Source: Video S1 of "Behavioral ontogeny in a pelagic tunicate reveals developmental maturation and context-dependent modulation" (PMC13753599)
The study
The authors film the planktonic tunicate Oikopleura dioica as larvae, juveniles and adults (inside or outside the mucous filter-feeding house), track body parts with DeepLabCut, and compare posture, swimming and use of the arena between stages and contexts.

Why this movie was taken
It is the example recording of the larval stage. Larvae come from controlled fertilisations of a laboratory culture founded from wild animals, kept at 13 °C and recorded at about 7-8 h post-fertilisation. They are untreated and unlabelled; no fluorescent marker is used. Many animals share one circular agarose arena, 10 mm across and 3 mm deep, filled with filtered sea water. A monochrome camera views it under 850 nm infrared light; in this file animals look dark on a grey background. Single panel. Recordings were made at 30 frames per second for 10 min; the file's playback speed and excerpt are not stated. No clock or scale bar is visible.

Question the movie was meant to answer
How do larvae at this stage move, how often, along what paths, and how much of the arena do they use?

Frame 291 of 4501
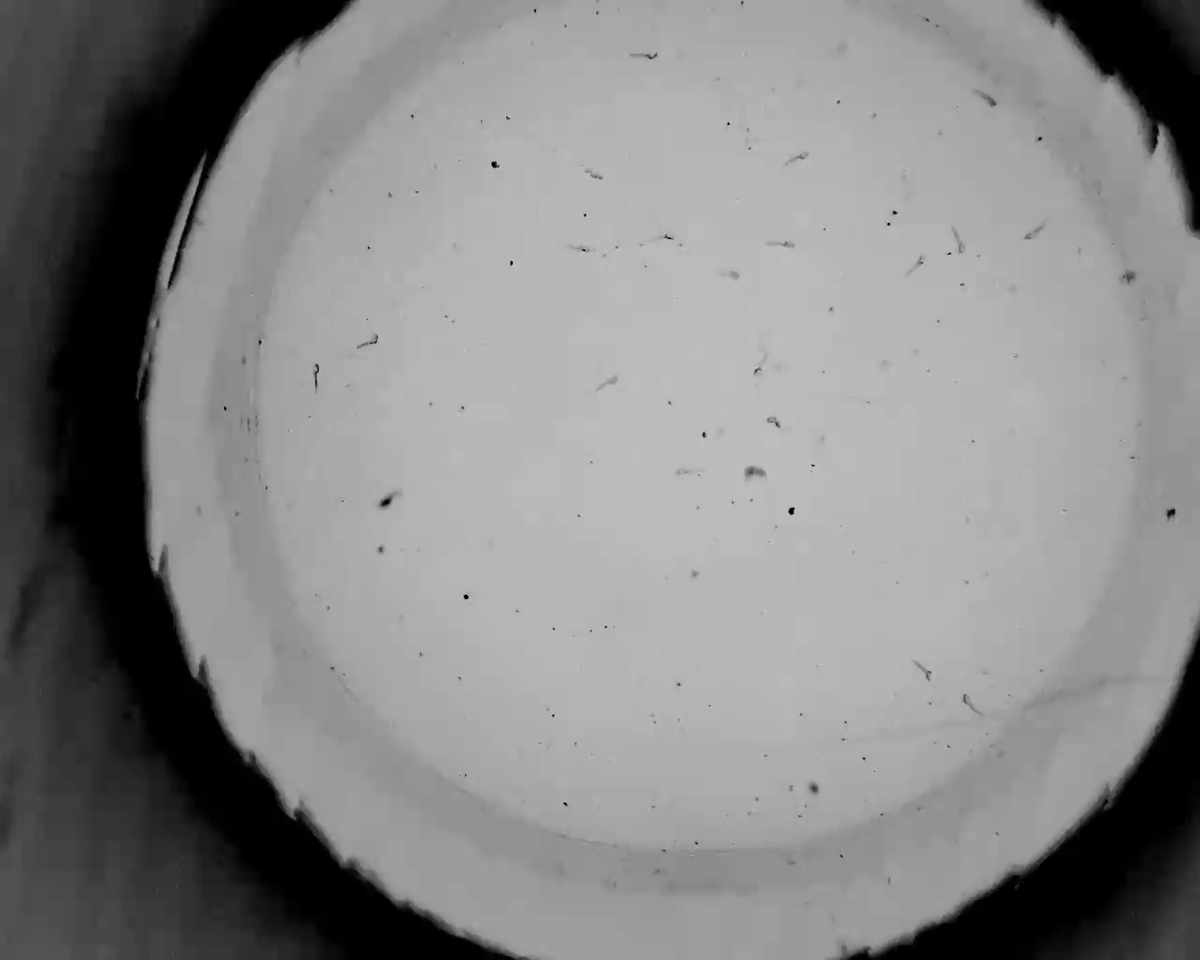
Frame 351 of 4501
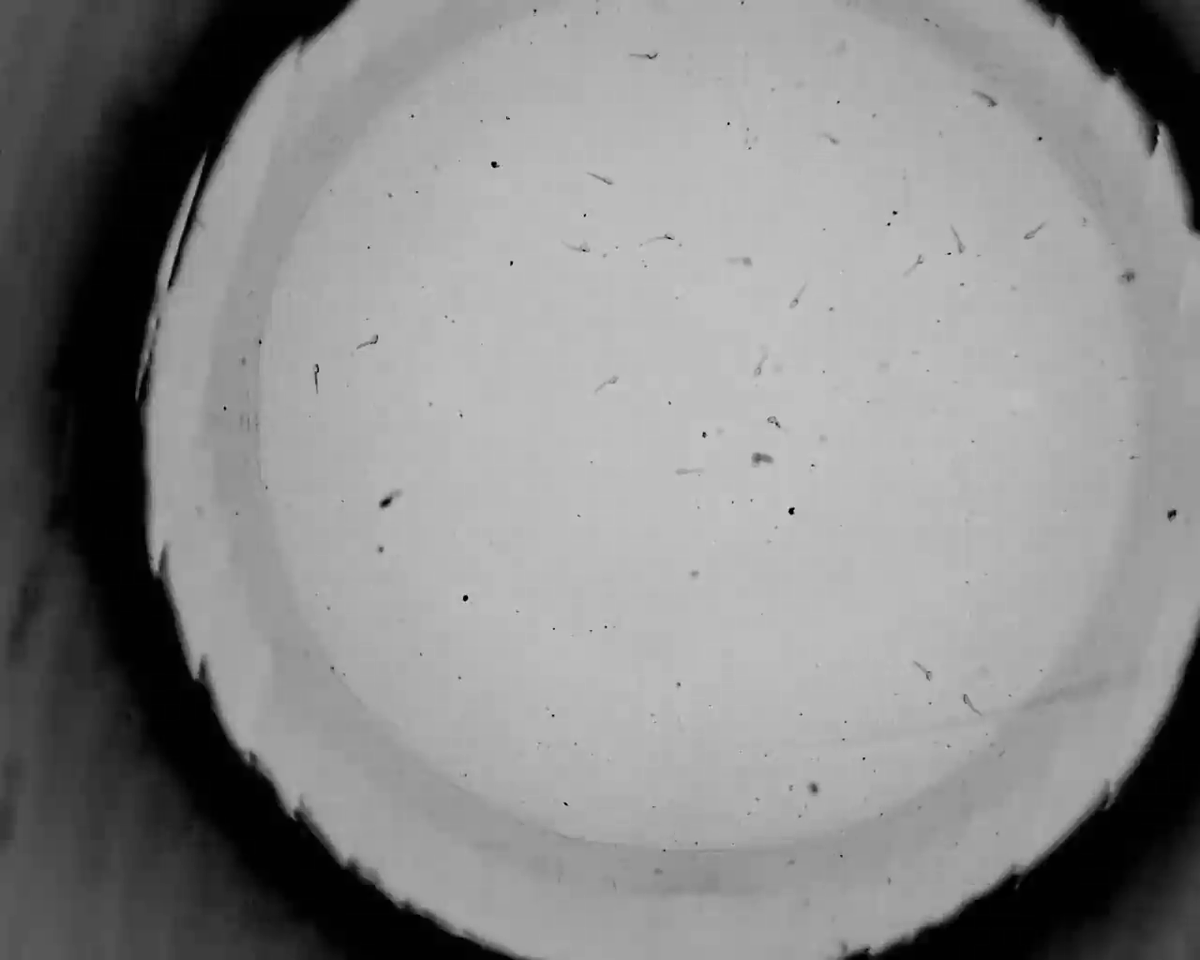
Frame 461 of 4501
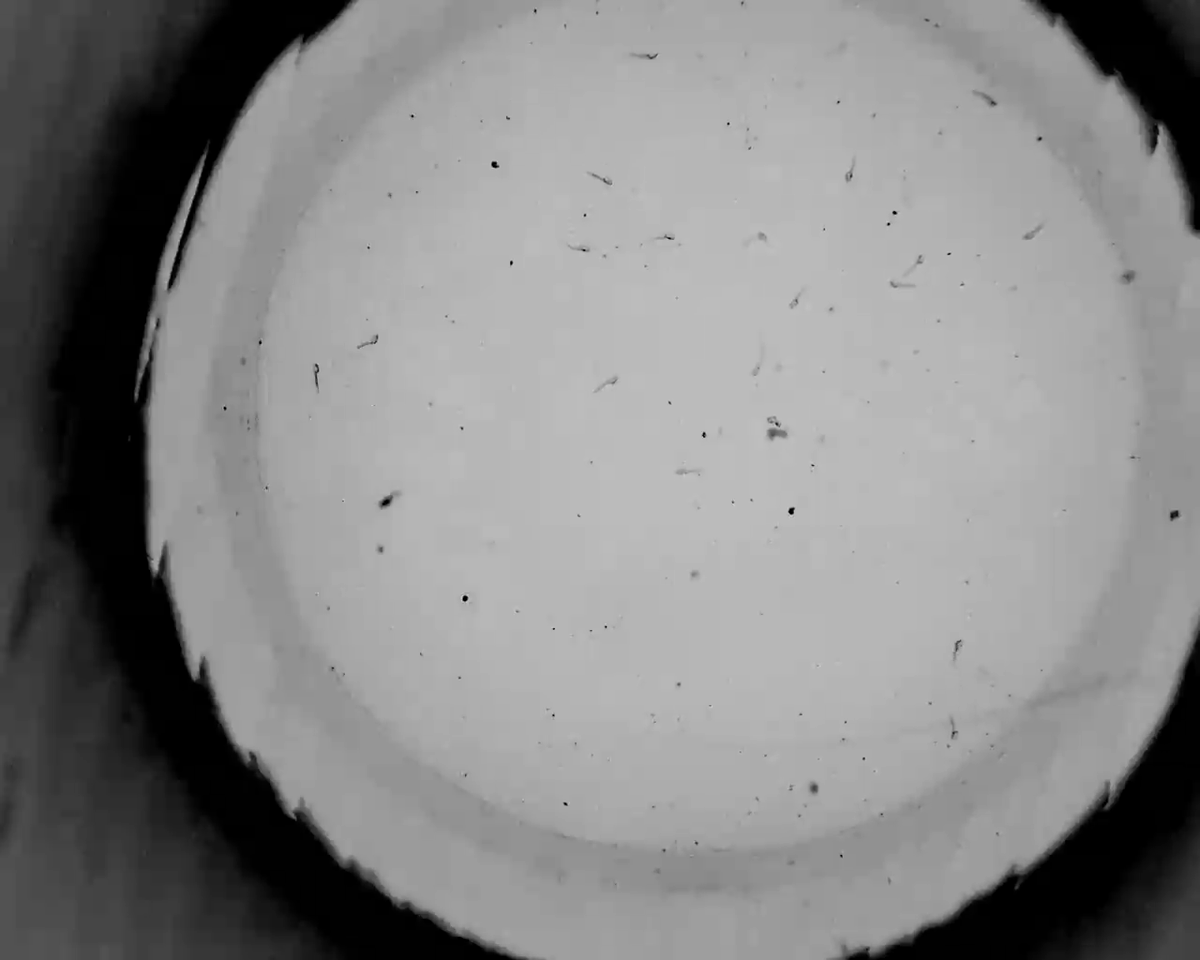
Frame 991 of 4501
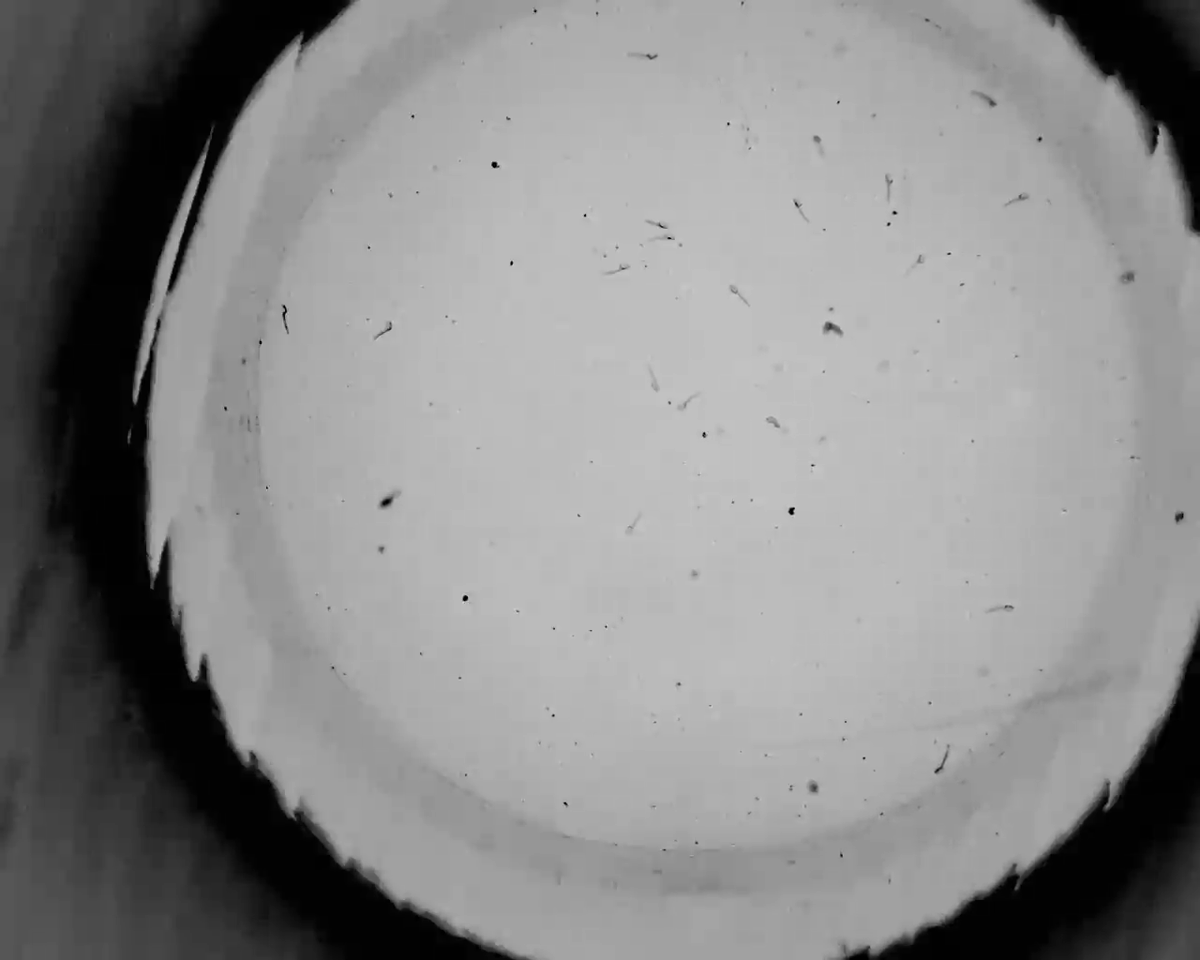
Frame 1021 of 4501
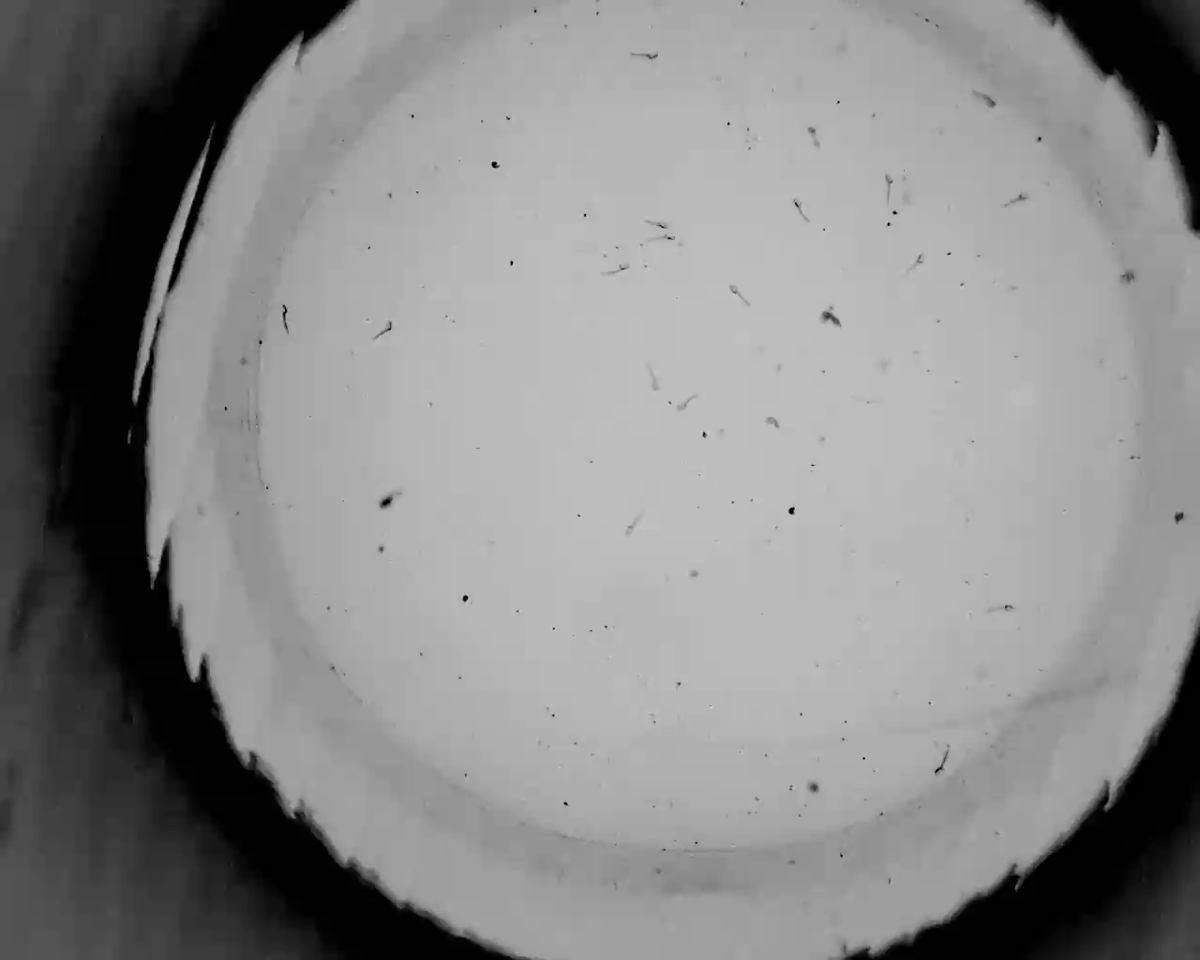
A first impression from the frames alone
One larva's bout clock slows smoothly, cycle by cycle, with very little jitter. Seen: bouts at about frames 257, 641, 1057, 1481, 1929, 2409, 2905, 3409 and 3937, so intervals of about 384, 416, 424, 448, 480, 496, 504 and 528. Every interval is longer than the one before. Random bout starts would scatter, so this looks like a deterministic slow oscillator whose period drifts. The background asks how often larvae move but does not mention per-animal periodicity or slowing. Inference: a pacemaker, perhaps in the caudal ganglion, slowed by maturation, falling excitability, cooling or recovery from handling.

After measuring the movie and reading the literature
Some tunicate larvae swim on slowing timers
In one dish of planktonic tunicate larvae, four of the six larvae that could be followed through five or more swims began each swim on a regular private timer of roughly one minute, and that timer slowed clearly during the film, while the other two slowed in the same direction on too few swims to be sure.

What could not be tested comes first: there is no neural recording, no temperature record and no second larval film, so neither the seat of the rhythm nor the cause of its slowing is established.

An Oikopleura larva here lies still, swims briefly, then lies still again. For the named larva the first reader was right. Nine bursts stand clear of everything between them, and a tenth follows 528 frames after the ninth. The intervals climb from 384 to 528 frames, end in a tie and never fall.

It is not one odd animal. Of six larvae followed through at least five bouts, four lengthen clearly (A, B, D, E) and two point the same way without significance (C, F). These six were chosen by eye, and six other chains were too mixed to use, some not lengthening. Without choosing animals, 78 of 91 rests last 312-616 frames with a near-empty gap below, and 31 of 47 following rests are longer, 12 shorter. The unselected scatter, 8%, is larger than in the curated larvae, so 'very little jitter' holds only for the latter. One larva at the wall never swam, and C was silent for a long stretch.

A common trigger is unlikely: three larval pairs slip through each other's phase, although A and B do not. A stretched time base is harder to exclude than I first wrote. Larva A slows 1.5-2.1 times faster than its neighbours, which no stretch explains, but without A one shared curve fits everyone. Temperature, settling after transfer, age or partly timing could supply that curve.

The source paper changes the novelty. Its text, as far as read, gives no intervals, but Figure S5A plots larval ethograms over ten minutes in which many rows tick regularly, about 54-85 s apart. That dates this file as the ten-minute recording sped up fourfold, with periods near 45-78 s. By eye two rows lengthen gently, about 54 to 60 s and 62 to 71 s; another does not. So the rhythm is shown there but not remarked on.

In the ascidian Ciona, a motor neuron pair fires at constant intervals that lengthen at a later stage, for example 55 to 85 s. A regular tunicate swim timer is thus a known kind. What remains is an appendicularian case whose timer lengthens cycle by cycle within minutes, in four larvae. Kreneisz and Glover remains unread. The deciding test is time-stamped full-rate tracking at clamped temperature, with staggered transfer times and ages.

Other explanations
1. Random starts, lucky series: about 1%; narrow rest distribution.
2. Common trigger (light, vibration, flow): about 2%; phases slip in three pairs, though A-B do not.
3. Time-base stretch (dropped frames): as sole cause about 8%. Against: A exceeds B, D, E (all six, p 0.007). For: without A one shared curve suffices, and bout speed falls and bout length rises weakly (rho -0.16, +0.16, p 0.19, 0.18). File playback alone is less likely since the source ethogram also seems to lengthen, but dropped frames in recording would affect both.
If biological, shares among causes: 4. settling or adaptation after transfer, about 40%: slowing levels off in A and B. 5. temperature, about 25%: shared curve fits; incubation was at 13 C and no recording temperature was found; warming would be expected to speed it. 6. maturation, about 20%: Ciona intervals lengthen with stage, but 10 min is short. 7. fatigue, oxygen or reserves, about 15%. None was tested.

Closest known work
PMC9880257 (opened in passages), Ciona motor neurons: the MN2 pair sets motor rhythm, with bursts at constant intervals in swimming larvae and longer ones later (example 55 s to 85 s). It cites Hara 2022 (bursts about every 20 s) and Akahoshi 2021 (about 80 s); neither opened. Same: tunicate larva, regular bouts on a minute scale, intervals that can lengthen. Different: ascidian, neural recording, lengthening between stages. 
PMC13753599 (source, opened): plots regular larval bouts in Figure S5A but no interval analysis found. 
Left as new: measuring the rhythm in an appendicularian and the cycle-by-cycle lengthening within 10 min in four larvae. Kreneisz and Glover (source ref 32, Oikopleura tail movements through development) was not found in the open search and not read; it may hold bout timing. Eight searches showed no Oikopleura paper on this in titles and openings.

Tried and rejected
Full-movie motion labelling ran out of memory; rerun gave 364 noisy events. Loose linking fragmented tracks; rest-segment chaining replaced it. Chains G-L not used for trends. Extra bouts in E at 2841 and 3377 are another larva arriving and leaving. My first statement that A slows 'twice' the others used endpoints; window slopes give 1.5-2.1. My first statement that playback was undecidable is replaced by Figure S5A. Juvenile regions other than the left one mix animals, CV 0.67 and 1.46.

